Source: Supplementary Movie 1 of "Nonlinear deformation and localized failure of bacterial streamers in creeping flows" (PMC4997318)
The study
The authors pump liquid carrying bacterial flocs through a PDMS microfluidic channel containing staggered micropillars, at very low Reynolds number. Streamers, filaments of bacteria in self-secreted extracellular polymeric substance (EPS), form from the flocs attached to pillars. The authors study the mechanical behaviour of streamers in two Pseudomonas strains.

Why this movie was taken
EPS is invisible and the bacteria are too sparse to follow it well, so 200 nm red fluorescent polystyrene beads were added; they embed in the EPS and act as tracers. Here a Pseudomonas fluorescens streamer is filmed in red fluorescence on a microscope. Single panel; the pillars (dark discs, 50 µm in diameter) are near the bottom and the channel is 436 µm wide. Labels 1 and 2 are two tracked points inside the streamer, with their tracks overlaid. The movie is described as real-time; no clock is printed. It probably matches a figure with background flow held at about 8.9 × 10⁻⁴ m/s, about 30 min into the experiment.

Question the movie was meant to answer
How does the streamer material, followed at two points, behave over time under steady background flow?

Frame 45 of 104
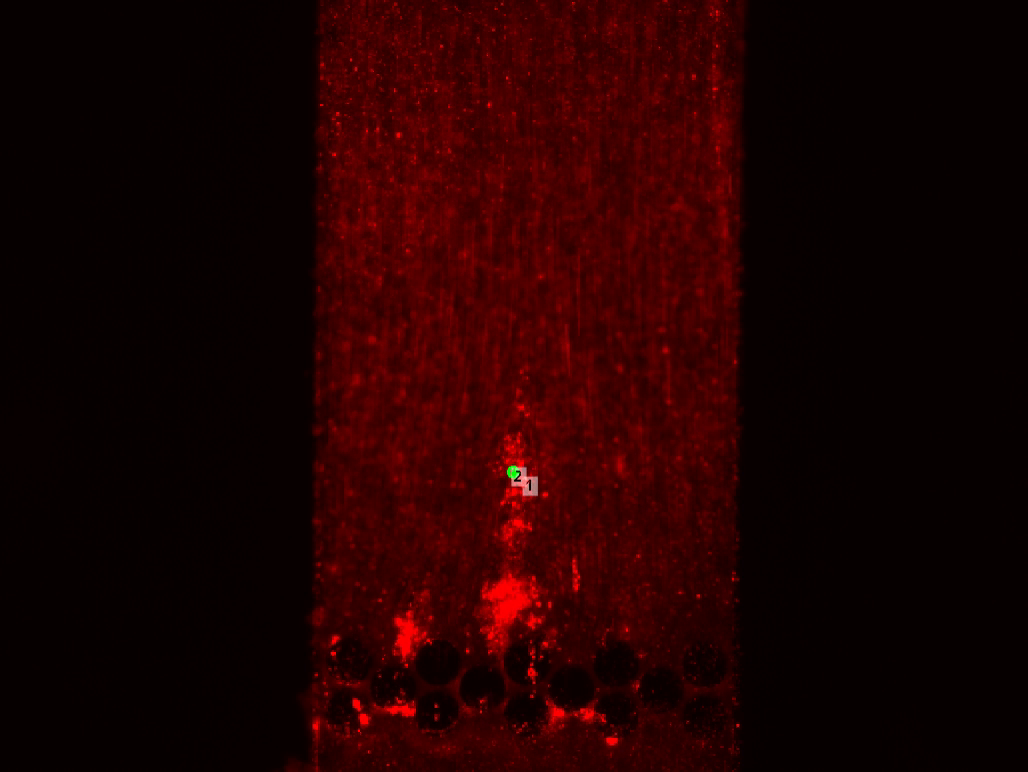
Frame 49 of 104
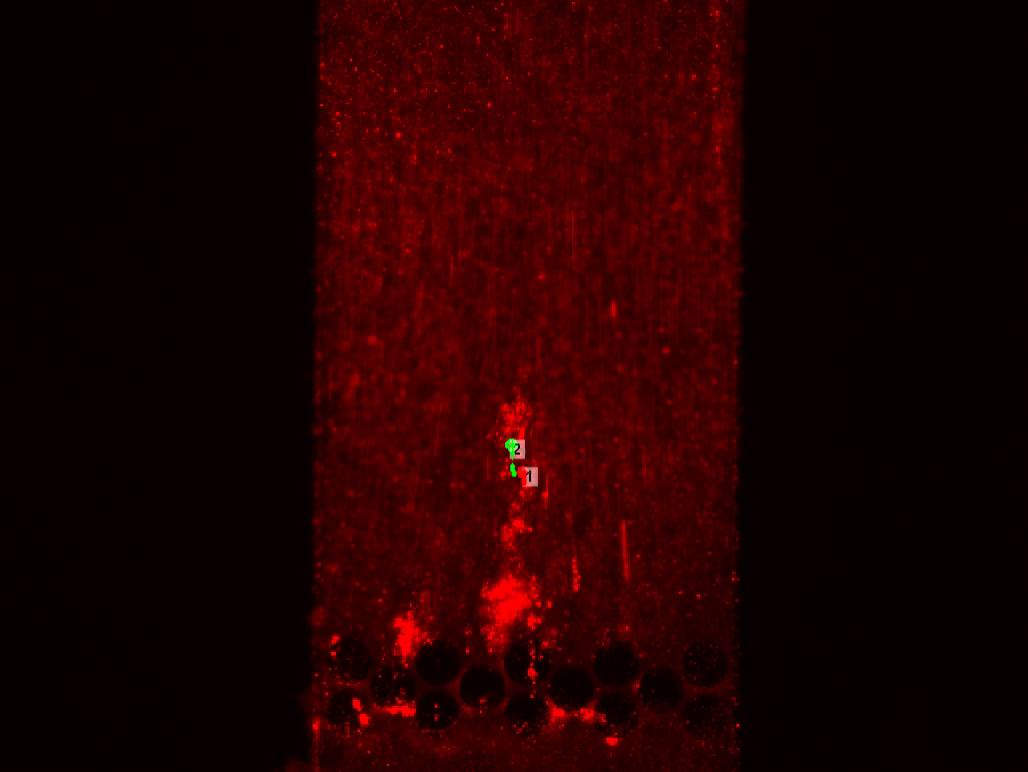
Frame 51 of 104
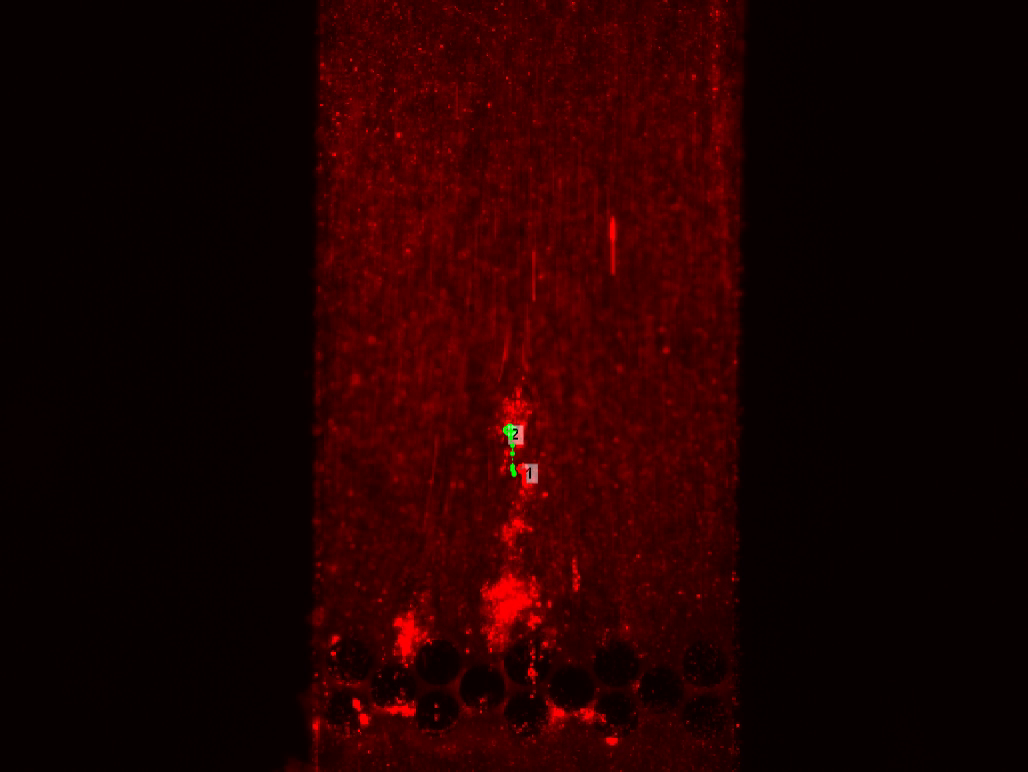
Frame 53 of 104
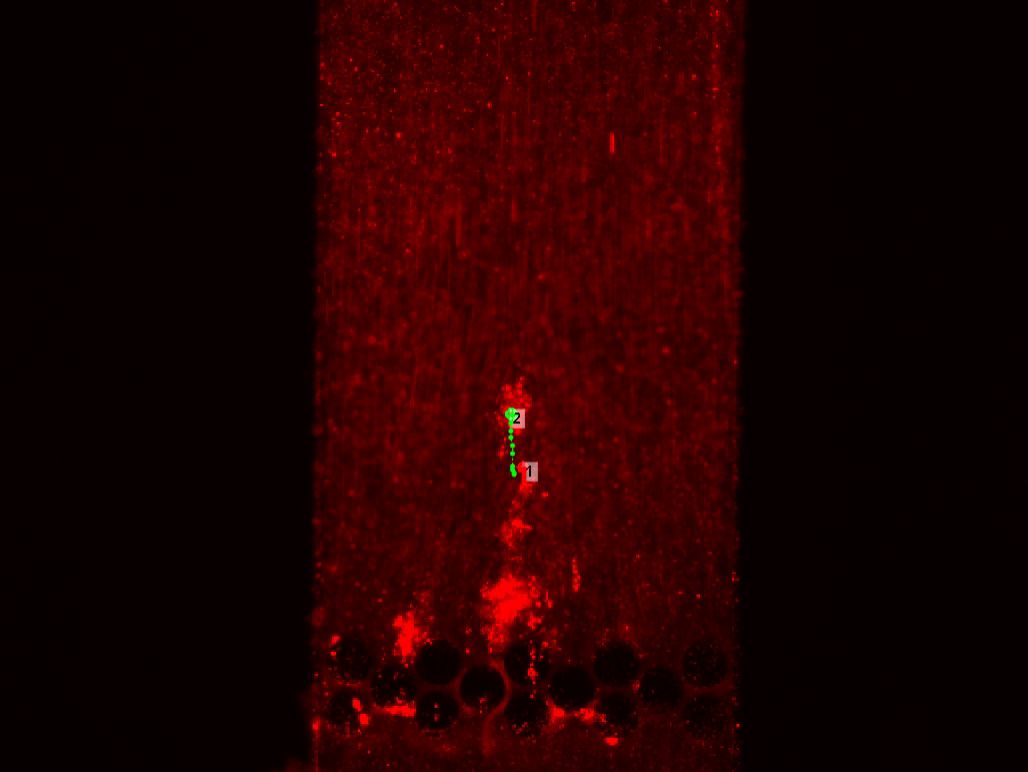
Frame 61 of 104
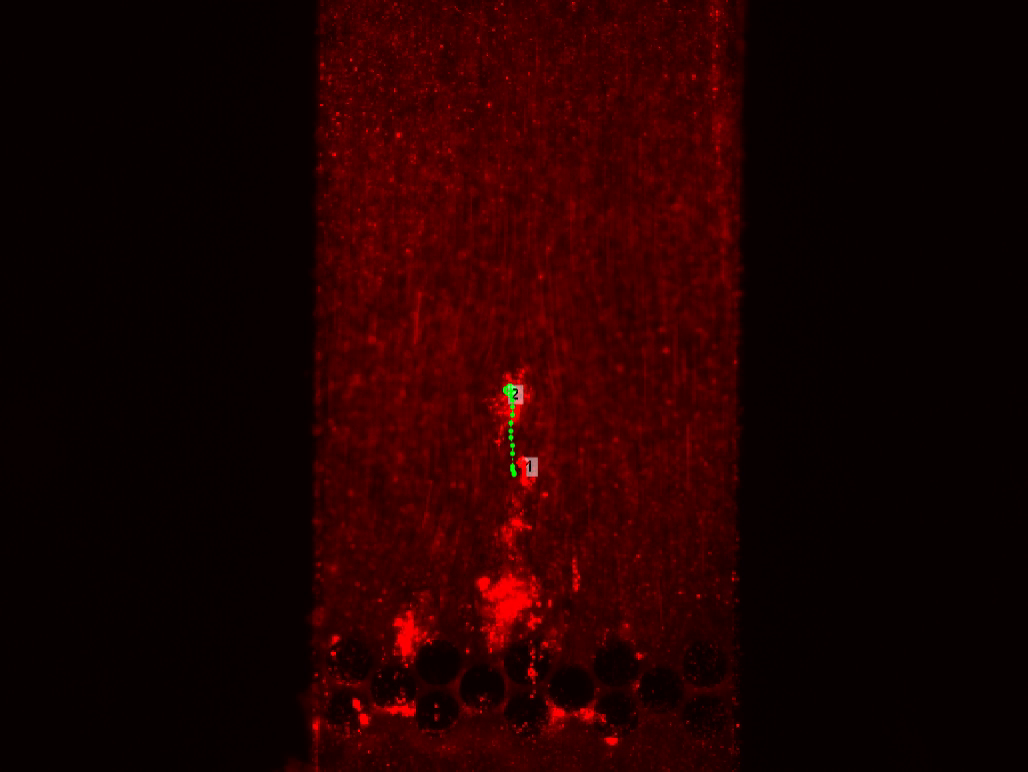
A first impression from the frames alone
Streamer material piles up against a nearly stationary tip while the strand behind it stretches. Point 2 moves roughly 70-80 µm downstream, but the outermost beads advance only about 10 µm, so the distal part shortens and the bead-rich patch thickens just as the section behind it lengthens several-fold. A single tethered filament under downstream drag should be in tension along its whole length, so shortening ahead of an extending neck is unexpected. My guess is that the tip sits on a separate taut EPS thread, or is stuck to the channel roof or floor, and the point-2 mass slides along it or folds against it until that support gives way. The tip moves with point 2 late in the creep phase and leaves with it from frame 97, which would fit release of such a second support. The notes mention the slow tip but mostly treat it as a poor gauge of length.

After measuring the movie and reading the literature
Streamer clump closes up on its slower tip
In one filmed bacterial streamer, a bead-rich clump moved about 77 µm downstream while beads nearer the tip moved only 5-25 µm, first closing the gap and then drawing level beside them, which suggests that the tip was held by something other than the clump.

Three tests this claim needs cannot be run: depth-resolved bead tracking, an EPS stain, and a second event. Everything below is one event in one streamer.

The observation holds. With the printed labels masked, bead texture of the body moves 77 px (about 78 µm) between frames 41 and 61, a clear bead pair nearer the tip 24-25 px, and the faint outermost beads about 5 px. The printed point-2 track gives 80 px. Static objects stay at zero. The first reader's 10 µm fits only the faintest beads, which may partly be background.

The gap closes in two steps. In frames 41-47, and in a 20 px jump from 47 to 48, the motion changes along the streamer and not across it: both sides of the body advance and the tip stays. In frames 48-61 it changes across the streamer: at the same height, 11 of 11 left patches move 28-40 px and 9 of 9 right patches 1-22 px. Allowing no overlap, 5 left patches move 35-40 px and 5 right ones 2-22 px. The body front ends up beside the old tip, as a two-horned front. So the 'pile-up' is at least partly overlap; added mass was not measured.

A loose floc crosses the same place at about 40 px per frame. A tip held only by the advancing body should not be left behind in such flow, so a separate hold is likely (about 65%). A parallel EPS strand is the simplest form (about 50%), but that is inference.

Several results go against a simple taut second thread. The lateral difference is absent before frame 48 and gone after 61. The body did shorten by 6-8 px in frames 41-47. The right lane shortens towards its own tip, from about 20 px to 2 px. Axial crumpling of one filament against a held tip (20%) and overlap of two streamers in depth (20%) remain open. A wall-stuck pair is unlikely, since it moves 25 px. Whether the hold broke at frame 97 cannot be told.

The paper shows the event in Fig. 4a without comment, plots only the point 1-2 distance in Fig. 4b and SF2, and models a uniform cylinder while allowing local rearrangement. The nearest other paper opened, PMC4538384, follows bead couplets in similar streamers and, in the passages read, does not describe this. What is left as new is distal closing and temporary side-by-side slip in one streamer, with a caution that the stretch ratio here may include slip.

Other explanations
1. Distal part of a single filament compressed or crumpled against a held tip. For: in 41-48 the closing is purely axial and the body front lags its rear by 6-8 px. Against: in 48-61 the difference is lateral and the left lane barely shortens. About 20%.
2. Tip beads belong to a different streamer at another depth, overlapping in projection. For: epifluorescence in a 50 µm deep channel. Against: body and pair both move 14 px in frames 51-53 and the clump leaves as one in 97-100. About 20%; also means a separate hold.
3. Outermost beads are fixed background. For: the tail region resembles frames 101-104 (correlation 0.36-0.67). Against: the pair moves and shows the same effect. Likely part of the -5 px figure; about 10% as a whole explanation.
4. Tracking or overlay artefact. Against: masked texture, back-checked tracks and static controls. The marker lags texture by about 18 px at frame 48 but agrees over 41-61. Under 5%.
5. Dropped frames at 47-48. Cannot be excluded, but would not give body 20 and pair 0.

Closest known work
PMC4997318 (opened, read through; source): the same event, treated as axial creep then necking, with a general remark on local rearrangement. Nearest other paper opened: PMC4538384 (keyword passages only): same group, same beads, floc-mediated streamers; follows bead couplets, large elastic strain and slow flow of couplets under constant flow. Not in the passages read: shortening ahead of a stretching section, or parts moving past one another. That is what is left as new, for one event. PMC8526168 (not opened): Maxwell model of streamer formation. PMC5460265 (not opened): hidden EPS heterogeneity sets how surface biofilm detaches. Nine searches (two in one round) of openly licensed titles and abstracts found nothing closer.

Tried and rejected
Narrowed after re-testing: lateral slip from the start (frames 41-48 are axial on both sides), a rigid body throughout (front and rear differ by 6-8 px in 41-47) and lasting lanes (gone after frame 61). Threshold measure of front and width: failed on background. Long chained tracks without back-check ran off after frames 48-50 (wall bead and outermost beads). Idea that the marker slips ahead of the material in 48-61: net agreement over 41-61, so it lagged and caught up. In 61-95 the marker moves about 27 px against 9-15 for visible texture, but the label hides the core; no claim. A passing floc as trigger near frame 40 (a check kymograph): seen, not tested.

